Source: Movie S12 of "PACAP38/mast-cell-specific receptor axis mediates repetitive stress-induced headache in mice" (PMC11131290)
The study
The authors test in male mice whether the neuropeptide PACAP38 and the mast-cell receptor MrgprB2 play a part in headache-like behaviour after repeated restraint stress (1 h a day for 3 days), and record from sensory neurons in living animals.

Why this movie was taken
It belongs to a set comparing trigeminal ganglion neurons across groups. This one is probably from a stressed MrgprB2-knockout mouse, with capsaicin injected into facial skin of the ophthalmic (V1) region after four baseline imaging cycles. Pirt-GCaMP3 (green, brighter when calcium rises) is in almost all primary sensory neurons. Anaesthetised mouse, exposed intact ganglion, 5x objective, single panel. The methods give about 4.5 to 8.79 s per frame; timing in this file is not stated. No scale bar or stimulus mark.

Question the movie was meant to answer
Which ganglion neurons change their calcium signal during the recording, when, and how many?

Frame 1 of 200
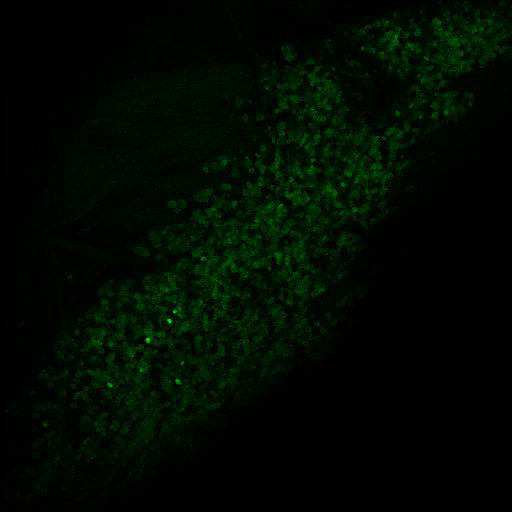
The trigeminal ganglion is at rest, with most of its neurons holding cytosolic calcium low. It houses the cell bodies of the face and dura's sensory neurons, each sending one axon branch to the periphery and one to the brainstem. Spikes from the skin can invade the soma and open voltage-gated calcium channels there, so GCaMP3 reports firing indirectly and more slowly than the spikes themselves.

Here hundreds of somata form a band beside a dim, striated sheet of axon bundles. Many appear as faint rings, as expected when GCaMP3 fills the cytoplasm but stays out of the nucleus. About half a dozen scattered, mostly small somata, clustered toward one end of the ganglion, are much brighter. They may be spontaneously active, but injured or strongly expressing cells would look the same in one frame; only a later rise or fall can tell.

Whether capsaicin is given at all is uncertain. A capsaicin and a filament recording of the same series are 15 frames long and name the stimulus on screen after four baseline frames; this one has 200 frames and no label, like two others of the series, and may show activity without a skin stimulus. If capsaicin is given, it will open TRPV1 channels on nociceptor endings in V1 skin. MrgprB2 sits on mast cells, which PACAP38 can activate through it (PMC10387048); mast cells are not visible here, and one animal cannot show a knockout's effect.

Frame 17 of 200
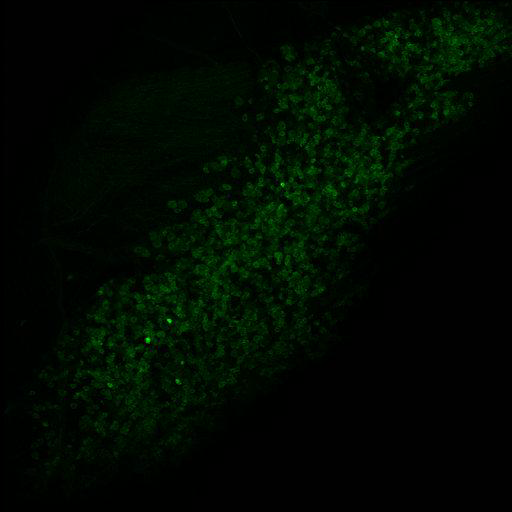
The ganglion stays mostly quiet, but individual neurons change state independently, as scattered spontaneous firing would produce. One small soma in the initial bright cluster is bright in frames 1 and 2 and at its neighbours' level from frame 3, so its brightness was raised calcium that it then cleared. Another small soma, in the middle of the ganglion, switches on at frame 7, reaching nearly three times its resting signal in one step, and holds that level with only a slow decline to frame 17. If the stated frame interval applies, that is at least three quarters of a minute, far longer than GCaMP3 takes to dim after a spike, suggesting repeated firing or prolonged calcium entry. Two other somata brighten briefly, one near the margin opposite the axon sheet at frames 6 and 7, the other between the middle and the bright cluster at frame 9 only.

Most of the remaining bright cells barely change, so tonic activity, damage and high expression all remain possible; one of the weaker ones has lost about a fifth of its signal and may be slowly clearing calcium. No group of neurons rises together, and without a stimulus mark no single onset can be tied to capsaicin.

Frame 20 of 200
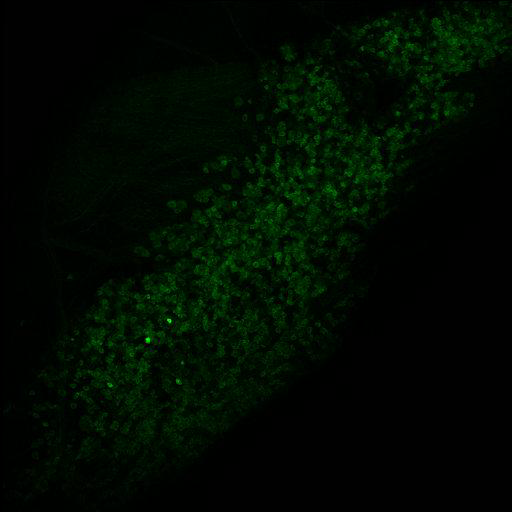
The mid-ganglion neuron that switched on at frame 7 now returns to rest. Its soma is still bright at frames 18 and 19, loses most of its signal at frame 20 and is then only slightly above its resting level. After thirteen frames of raised calcium, this fall suggests that firing or calcium entry stopped and that pumps and exchangers cleared the ion. Such recovery argues against a dying cell or fixed high expression. The soma between the middle and the bright cluster that flashed at frame 9 lights up again at frame 19 and is back at baseline one frame later, so one cell is firing brief, separate bursts.

The bright cluster persists, and one of its two brightest somata has gained about a sixth of its signal. The ganglion moves slightly at frame 20, so this gain, and the dim centre now visible in one bright soma, could come from the shift as well as from calcium. With one neuron falling as another briefly rises, the activity still looks spontaneous and uncoordinated.

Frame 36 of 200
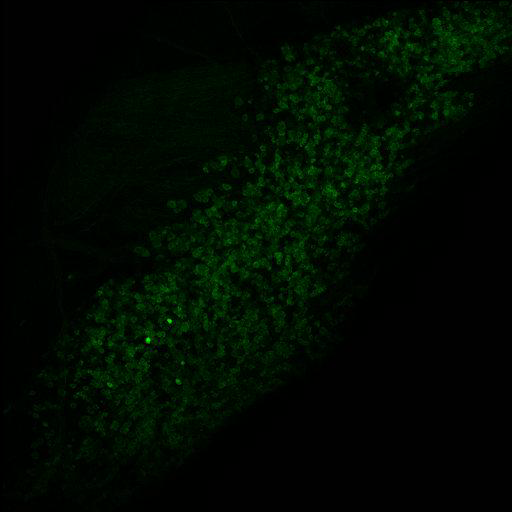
Most of the ganglion stays at rest through this interval, and its main change is a slow recovery: one of the small somata that began bright, toward the outer side of the cluster, completes a smooth fall and by about frame 35 is level with its neighbours. Cells beside it hold their signal across the same frames, so bleaching or a depth change explains this poorly; calcium that was raised at the start, by tonic firing or earlier stress, has probably been cleared over two to three minutes at the stated rates. That makes fixed high expression unlikely for this cell. Another soma beside the cluster flashes only at frame 34, as a brief volley would.

The mid-ganglion neuron that recovered earlier remains quiet, so its long calcium episode has not recurred. The two brightest somata and two weaker ones persist with minor flicker; for them sustained firing, poor calcium clearance and high GCaMP3 expression all remain possible. The dim centre noted in one of them at frame 20 is now filled in, so it is weak evidence for a nucleus-excluding cell.

No group of neurons rises together, so nothing here looks like a shared response to a skin stimulus.

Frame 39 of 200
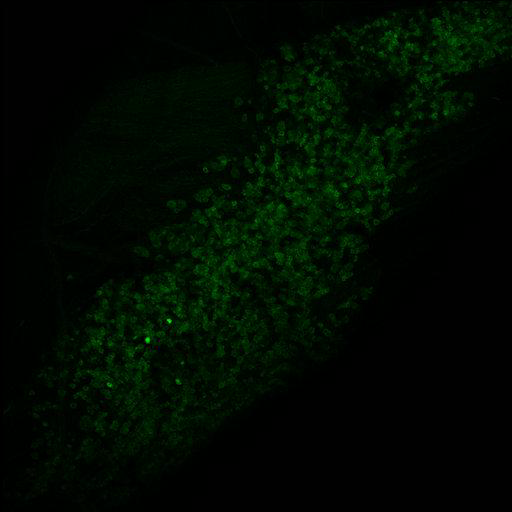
The ganglion's neurons show no convincing new calcium response here; a different layer of cells has probably come into the imaging plane. Between frames 38 and 39, many somata along the margin opposite the axon sheet become visible together, mostly as dim rings around a darker nucleus. Cells firing hard should instead brighten well above their neighbours. Axon bundles also sharpen while some somata nearer the sheet blur, which a shift or tilt of the tissue explains better than a wave of firing. These marginal neurons should not be counted as responders unless they later rise and fall in a steady plane.

The small bright somata persist. One at the outer end of the cluster looks slightly brighter at frame 39, but the same shift could cause that. What moved the ganglion is unknown: breathing, drift or handling of the face during an injection are all possible, so this does not date the capsaicin.

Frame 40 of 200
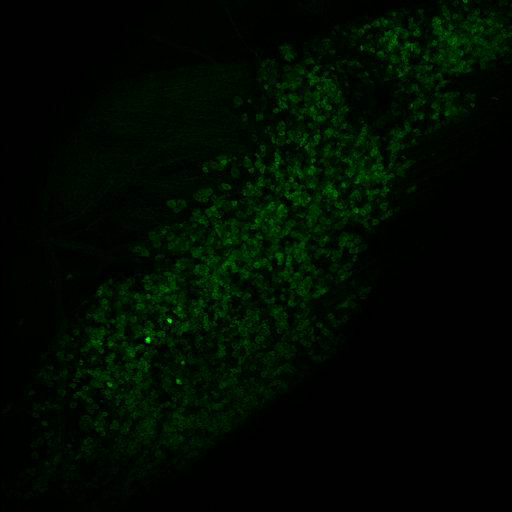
The ganglion's neurons remain at rest, and the marginal somata behave as tissue movement would predict, not as capsaicin responders would. Many cells along the margin opposite the axon sheet that had appeared together at frame 39 dim or blur together by frame 40, while somata elsewhere change in sharpness. Separate neurons would be unlikely to start and stop firing in step within one frame. The ganglion has not simply moved back: frame 40 matches frame 38 no better than frame 39 did, so the tissue has slipped in two steps to a new depth or tilt. A push from outside, such as handling of the face, or a spontaneous slip could do this. This supports leaving those cells out of the count.

In the bright cluster, the outer-end soma that looked brighter at frame 39 is dimmer again. A brief burst could do this, but the fall coincides with the shift, so it is not a secure calcium event. The two brightest somata keep their signal through the movement, as do two weaker ones nearby, leaving sustained calcium or high GCaMP3 expression equally possible. No group of neurons shows a shared, lasting rise.

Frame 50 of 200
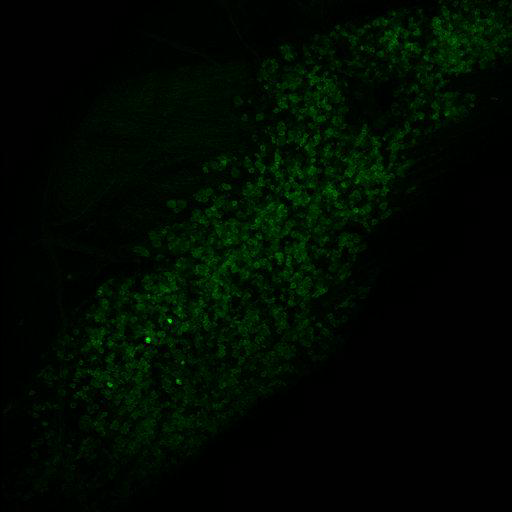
One neuron starts firing in bursts while the rest of the ganglion stays at rest. Its soma, near the margin opposite the axon sheet in the middle of the ganglion, is a faint ring at frame 41, more than doubles its signal at frame 42, falls back by frame 44, rises again at 45 and then climbs over frames 47 to 49 to about three times its resting level before dropping at frame 50. Neighbouring somata stay level through these rises and falls, so spike volleys followed by calcium clearance explain them better than focus. The bursts begin within two or three frames of the tissue movement at frames 39 and 40; the movement may have excited the cell mechanically, but one coincidence cannot show it.

The mid-ganglion neuron that recovered by frame 20 remains quiet. A small soma beyond the bright cluster, toward the outer end, flickers on for single frames at 44 and 49, as it did at 32 and 38. The two brightest small somata and two weaker neighbours hold their signal, which favours high GCaMP3 expression or chronically raised calcium over bursting. They were bright from the start, so they cannot count as responders. No group brightens together.

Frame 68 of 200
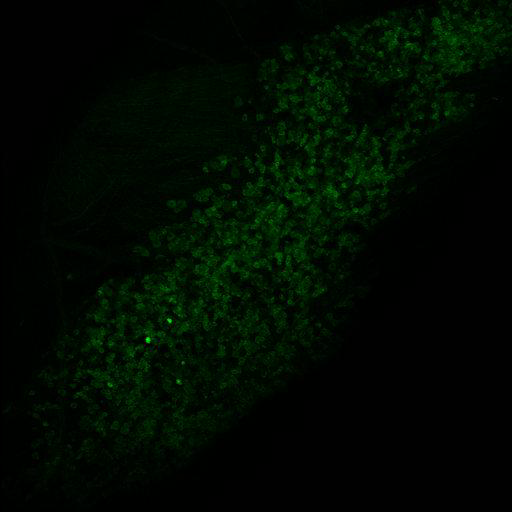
The bursting neuron near the margin opposite the axon sheet quiets down. It fires weakly at frames 52 and 54 and then stays a faint ring through frame 68, so its activity lasted about a dozen frames and its calcium was fully cleared. The soma between the middle of the ganglion and the bright cluster that flashed at frames 9 and 19 flashes once more at frame 58, and the small soma toward the outer end flickers on at frame 66. Each event lasts a single frame while neighbours hold steady, as a short independent volley would.

At the end of the ganglion away from the bright cluster, a small patch brightens gradually from about frame 53 to 63, but somata along the same margin sharpen over the same frames, so slow drift of the tissue is as likely as calcium entry.

The two brightest somata and their two weaker neighbours stay within about a tenth of their earlier signal, so neither bleaching nor calcium clearance is evident in them. At the stated rates these 18 frames span about 80 to 160 s, long enough for a capsaicin response to build had an injection just preceded them; no shared rise is visible.

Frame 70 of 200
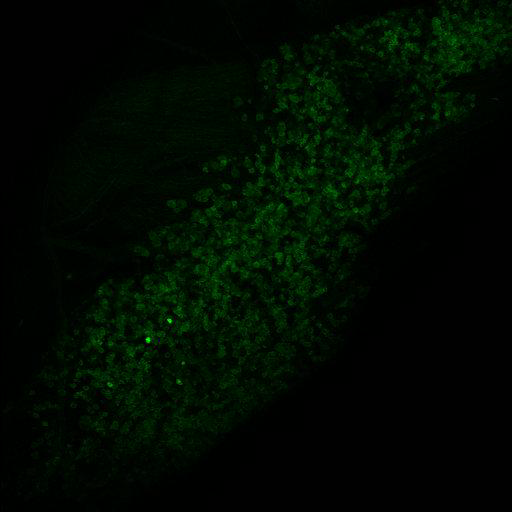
The ganglion's neurons remain at rest from frame 68 to 70, with no group showing a shared calcium rise. Toward the outer end of the ganglion, beyond the bright cluster, one small soma stands out slightly more at frames 69 and 70, and a weakly bright one nearby gains contrast. Brief firing could do this, but neighbouring somata also show clearer rims by frame 70 while cells in the middle and at the opposite end change sharpness in patches. A small tilt or depth change in the living tissue therefore explains the pattern better than capsaicin-driven input, and these two cells should be counted only if their signal keeps rising or later falls in a steady plane.

The two brightest small somata hold their signal, and the mid-ganglion neuron that recovered earlier stays quiet. Two frame steps are too short to separate slow calcium accumulation from movement.

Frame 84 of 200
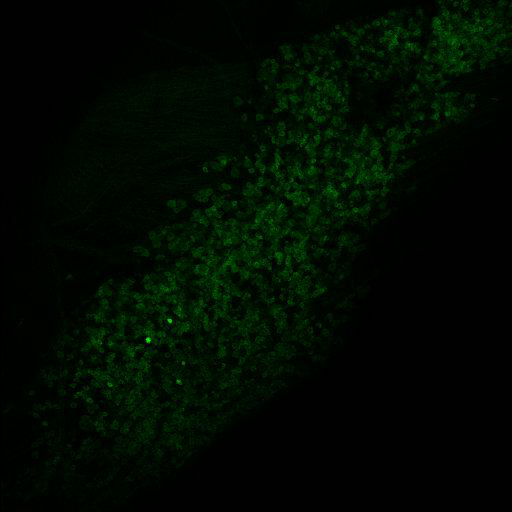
The ganglion's neurons stay mostly at rest from frame 70 to 84, with no group rising together, but one small soma beyond the bright cluster, toward the outer end, fires in short separate events. It is a faint ring at frame 70, lights up at frame 75, and again at 81, 83 and 84, roughly doubling or tripling its signal for a single frame each time while the cells around it hold steady. Since it also flickered in the same way at frames 32 to 49 and at 66, it is a neuron that fires now and then, probably with intrinsic irregular excitability or occasional input from its ending.

The weakly bright soma that gained contrast at frame 70 loses it again by frame 84. Rims elsewhere sharpen and blur in patches, so a small depth change remains as likely as calcium for that cell, and it should not be counted.

The two brightest somata and a weaker neighbour hold their signal, again favouring high GCaMP3 expression or chronically raised calcium over bursting. A shared TRPV1-driven volley is not visible in this plane.

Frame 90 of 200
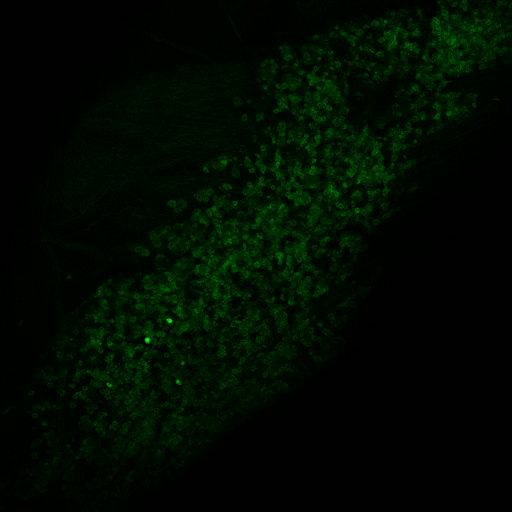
The ganglion moves abruptly at frame 90, and little of what changes there is calcium. From frame 84 to 89 neurons keep their signal, but at frame 90 many somata change sharpness together, a shift about as large as the one at frames 39 and 40. Rims in the middle soften, a few somata at the margin opposite the axon sheet look clearer, and the two brightest somata look broader and gain a tenth or more of their signal in the same frame. Cells across the whole ganglion would not start firing in step like this, so a brief displacement explains it better. Breathing, a reflex or handling of the face could cause it.

One small event precedes the shift. A mid-ganglion soma nearer the axon sheet, which has held a flat signal since the start, rises by about a fifth at frame 87 for one frame. This is small but well outside its earlier flicker, so it may be a first short volley.

No soma switches on and stays on, and no group rises together, so the interval shows no large recruitment in this plane.

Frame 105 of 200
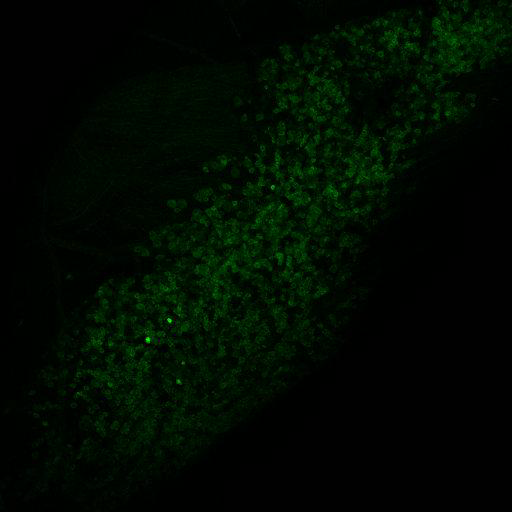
Two separate ganglion neurons now fire, the clearest activity since the early frames. A small mid-ganglion soma nearer the axon sheet, quiet until the slight rise at frame 87, lights up fully at frame 94 and again at 97, 101 and 105, returning toward a faint ring each time. Its neighbours keep their rims, so repeated spike volleys, each followed by calcium clearance, explain this well. The soma lies beside, but is not, the neuron that stayed on from frame 7 to 19.

The second neuron, near the margin opposite the axon sheet, is a dim ring until frame 101, doubles at frame 102, reaches more than three times its resting signal at 103, fades at 104 and is a dim ring again at 105. The same cell is visible before and after, so movement explains this poorly. A short, intense burst that opened voltage-gated calcium channels fits; the rise lasted three frames, or about 13 to 26 s at the stated rates.

The two neurons do not rise and fall together, so independent firing fits better than a shared volley. In the bright cluster, a weaker soma toward the outer end dims slowly, through falling calcium or focus. The two brightest persist.

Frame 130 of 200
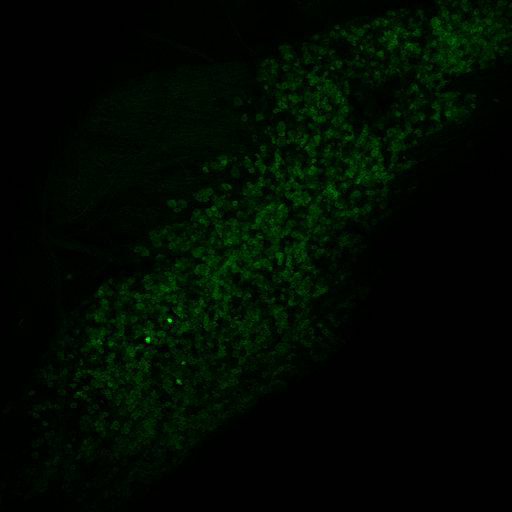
One mid-ganglion neuron fires almost continuously in short bursts. The small soma nearer the axon sheet peaks at frames 105, 108, 111, 114, 116, 119, 123 and 126, often more than doubling its signal, and drops to a faint ring between most of them before resting at frames 129 and 130. Bursts every two to four frames, roughly 10 to 35 s at the stated rates, with recovery in between, suggest a cell that still handles calcium well. The true rhythm may be faster, because calcium can rise and clear between frames. Ongoing input from its peripheral ending or intrinsic excitability could drive it. It counts as one active cell.

The neuron near the margin opposite the axon sheet that fired at frame 103 fires once more, at frame 108, for a single frame and at about twice its resting signal. The tissue jumps in that same frame, but neighbouring somata barely change, so the rise is probably calcium; the jump may have stimulated the cell, or an outside stimulus may have caused both.

No other neurons join in, so broad recruitment remains unsupported. The two brightest somata persist, and a weaker one nearby dims slightly.

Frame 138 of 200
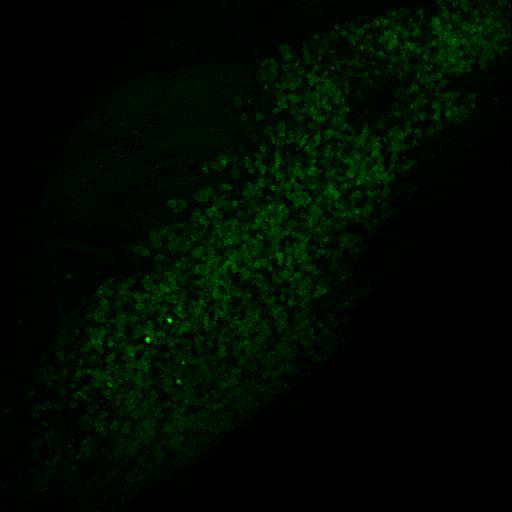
The repeat-bursting mid-ganglion neuron fires again and recovers. Its soma is a faint ring at frame 130, triples its signal at frame 131, fades over 132 and 133, is near baseline by 134 and rises more weakly at 137 and 138. Its position matches the cell that burst from frame 94 to 126, so this is the same neuron and not a new responder. Nearby rims barely change during the rise, so calcium entering through voltage-gated channels explains it better than movement. The bright ring around a darker centre fits GCaMP3 in the cytoplasm of an intact neuron. The six frames between the two peaks are the longest pause since it became active, so its bursting is irregular.

No neighbours join it, which again fits independent firing better than broad capsaicin recruitment. One of the two brightest somata, the one nearer the middle of the ganglion, has edged up by several per cent; the tissue shifts slightly at frame 137, so this is not yet a secure calcium rise. The other keeps its signal.

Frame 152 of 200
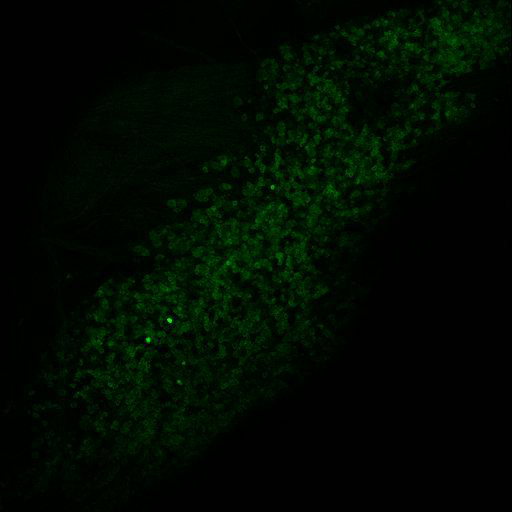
The repeat-bursting mid-ganglion neuron keeps firing, clearing its calcium between episodes. Its soma is raised at frames 140 to 142, bright at 145, bright again from 147 to 149, a faint ring at 150 and 151, and bright at 152. The rims around it stay steady and its position is unchanged, so this is one irregularly bursting cell. Onsets two to five frames apart, about 9 to 44 s at the stated rates, with quick recovery suggest that pumps and exchangers remove the calcium that each volley lets in. Pacemaker-like excitability or intermittent input from its peripheral ending could drive it, and somatic calcium cannot tell them apart.

One of the two persistently bright somata, the one nearer the middle of the ganglion, now gains calcium slowly. Its signal climbs frame by frame and by frame 152 is about a quarter above its earlier level, while its surroundings stay flat and the other bright soma dims slightly. A focus change should not lift one cell steadily while neighbours hold, so tonic firing or weakening calcium clearance is more likely.

No neighbours join in, so broad capsaicin recruitment remains unsupported.

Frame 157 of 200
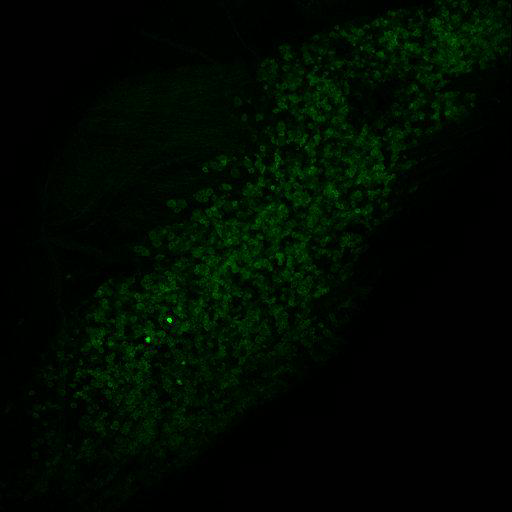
The small bursting neuron nearer the axon sheet in the mid-ganglion fires again after only a short pause. Its soma is bright at frame 152, down to a faint ring at frames 153–154, brightest at frame 155, then fades through 156 and 157. Its position is unchanged, so this is one cell bursting repeatedly, with about 13 to 26 s between peaks at the stated rates. The abrupt rise and slower fall fit calcium entry during a spike volley followed by clearance.

Movement may exaggerate the contrast: rims along the margin opposite the axon sheet are clearer at frames 153, 154 and 157. Yet the soma also fades between frames 155 and 156, which look matched in plane, so calcium probably did fall.

The bright soma nearer the middle of the ganglion goes on accumulating signal and is now almost a third above its level before frame 130, while the second brightest soma does not follow. Slowly building calcium in one cell, from tonic firing or failing clearance, fits this best. Another soma, between the middle and the bright cluster, is modestly raised only at frame 152, too briefly to count securely. No group joins in.

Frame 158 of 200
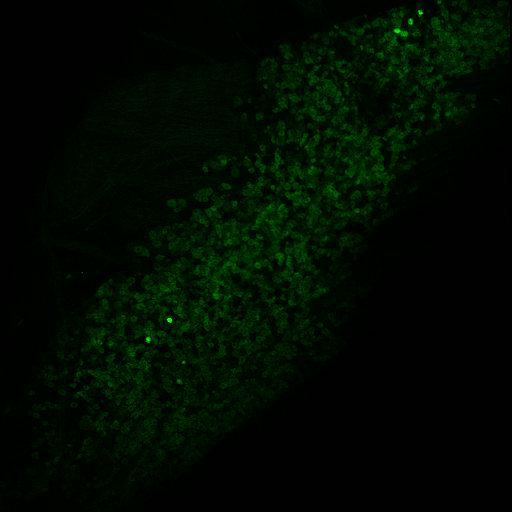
A small group of neighbouring neurons fires together for the first time in this recording. At the end of the ganglion away from the bright cluster, near the margin on the axon-sheet side, four adjacent small somata jump at frame 158 to about three to six times their signal at frame 157. A fifth soma at the edge of the view and a sixth, between the middle of the ganglion and the bright cluster, also rise. Rims elsewhere shift in sharpness, but these cells far outshine their neighbours, so calcium entry explains them better than a change of plane.

The tissue makes its largest jump of the recording so far in this same frame, so firing and movement probably share a cause or one causes the other. Touch or a needle on one patch of face could do both, since cells serving the ophthalmic and maxillary skin occupy different parts of the ganglion (in rat, PMC8989975). Motion could also excite somata directly: in nerve-injured dorsal root ganglia, pressing on blood vessels makes adjacent neurons fire in clusters, though uninjured controls showed none (PMC12140901). Coupling between neurons, which rises in mouse trigeminal ganglia in an itch model (PMC8909456), is a third possibility. One frame cannot show whether the rise will last.

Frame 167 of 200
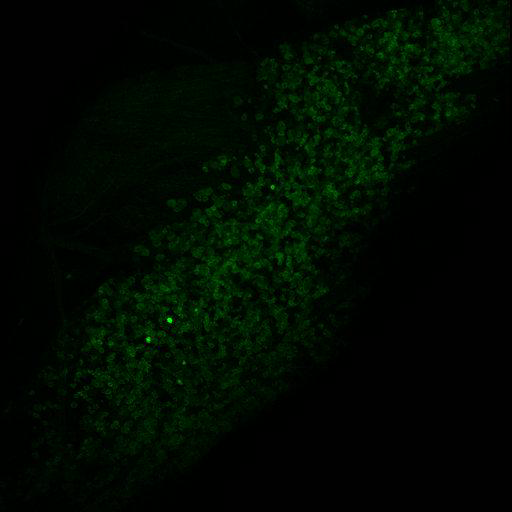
The neurons that fired together at frame 158 return to rest one by one. One of the four neighbours is back near baseline at frame 159 and a second is nearly so; the two others fade over frames 159 and 160 and approach rest at 161 to 162. The soma at the edge of the view keeps rising to about frame 161 and then falls by frame 166, while surrounding rims remain visible. Different decay times in cells that started together suggest that each received a different amount of firing or clears calcium at its own rate. Most of the rise lasted one to four frames, up to about 35 s at the stated rates. Capsaicin often drives longer firing in TRPV1 neurons, so a brief mechanical trigger fits somewhat better, though rapid desensitisation could shorten a response.

The bursting mid-ganglion neuron continues separately, peaking at frames 160, 164 and 167, with 160 its strongest burst so far. The spacing of three or four frames is the same as before the group event, so its excitability has not clearly changed. The bright soma nearer the middle of the ganglion reaches about 40% above its earlier level and stops climbing near frame 161. No lasting broad recruitment appears.

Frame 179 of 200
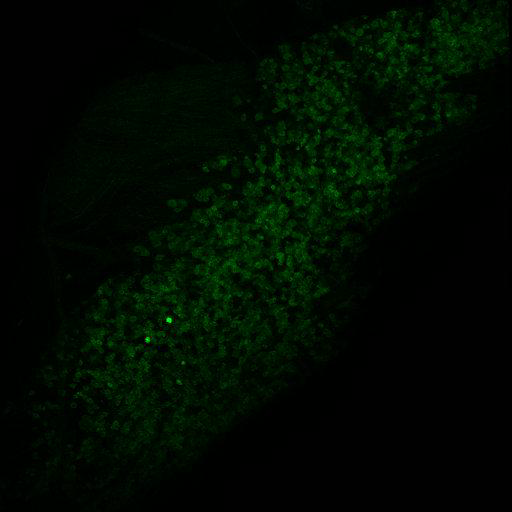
The bursting mid-ganglion neuron continues at its usual irregular pace. After frame 167 its soma rests through most of frames 168 to 171, bursts strongly at 172, fades at 173, bursts again at 176 and starts another rise at 179. Rims around it remain visible and calcium returns to baseline between bursts, so firing and clearance are both intact. There is no sign that it is quieting down.

The soma between the middle of the ganglion and the bright cluster that flashed at frames 9, 19 and 58 flashes again at frame 169, so it is one rarely firing neuron and not a new cell. Another, farther toward the end where the group fired, flashes at frame 171.

At frame 179 a soma in the middle of the ganglion, toward the margin opposite the axon sheet, nearly doubles its signal just as the tissue jumps again. Its neighbours do not brighten with it, so it probably fired; as at frames 108 and 158, firing and movement coincide, which hints at a shared stimulus or a mechanical trigger. The neurons that fired at frame 158 stay silent, and the bright soma that had climbed holds its new level.

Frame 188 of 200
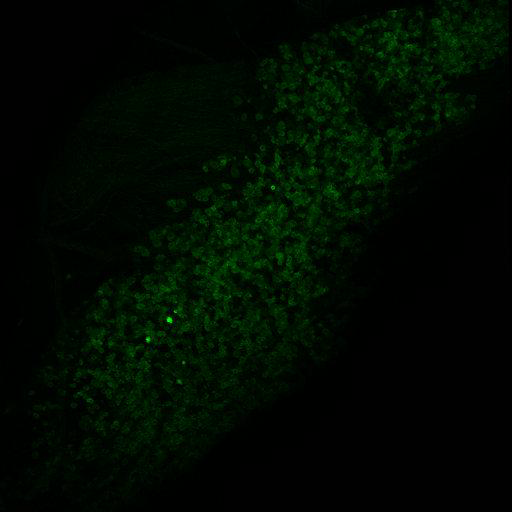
The bursting mid-ganglion neuron goes on firing. Its soma is still raised at frame 180, a faint ring at 181 and 182, bright at 183 and 184, at rest at 185 and raised from 186 to a clear bright ring at 188. Surrounding rims hold steady, so repeated calcium entry during spike volleys explains this better than movement. Onsets three or four frames apart, about 13 to 35 s at the stated rates, match its earlier pace, and fluctuating intrinsic excitability or intermittent peripheral input would both fit.

The soma that lit up with the tissue jump at frame 179 fades over 180 and 181 and is at rest by 182, as a short volley followed by clearance would produce.

At frame 188 a small soma beside the brightest persistent cell lights up. It is the same soma that was bright in frames 1 and 2 and went dark at frame 3, so this neuron is alive and fires rarely. The flickering soma toward the outer end is raised at frames 184, 186 and 188. The group from frame 158 stays silent, and the bright soma that had climbed keeps its higher level while the other slowly dims.

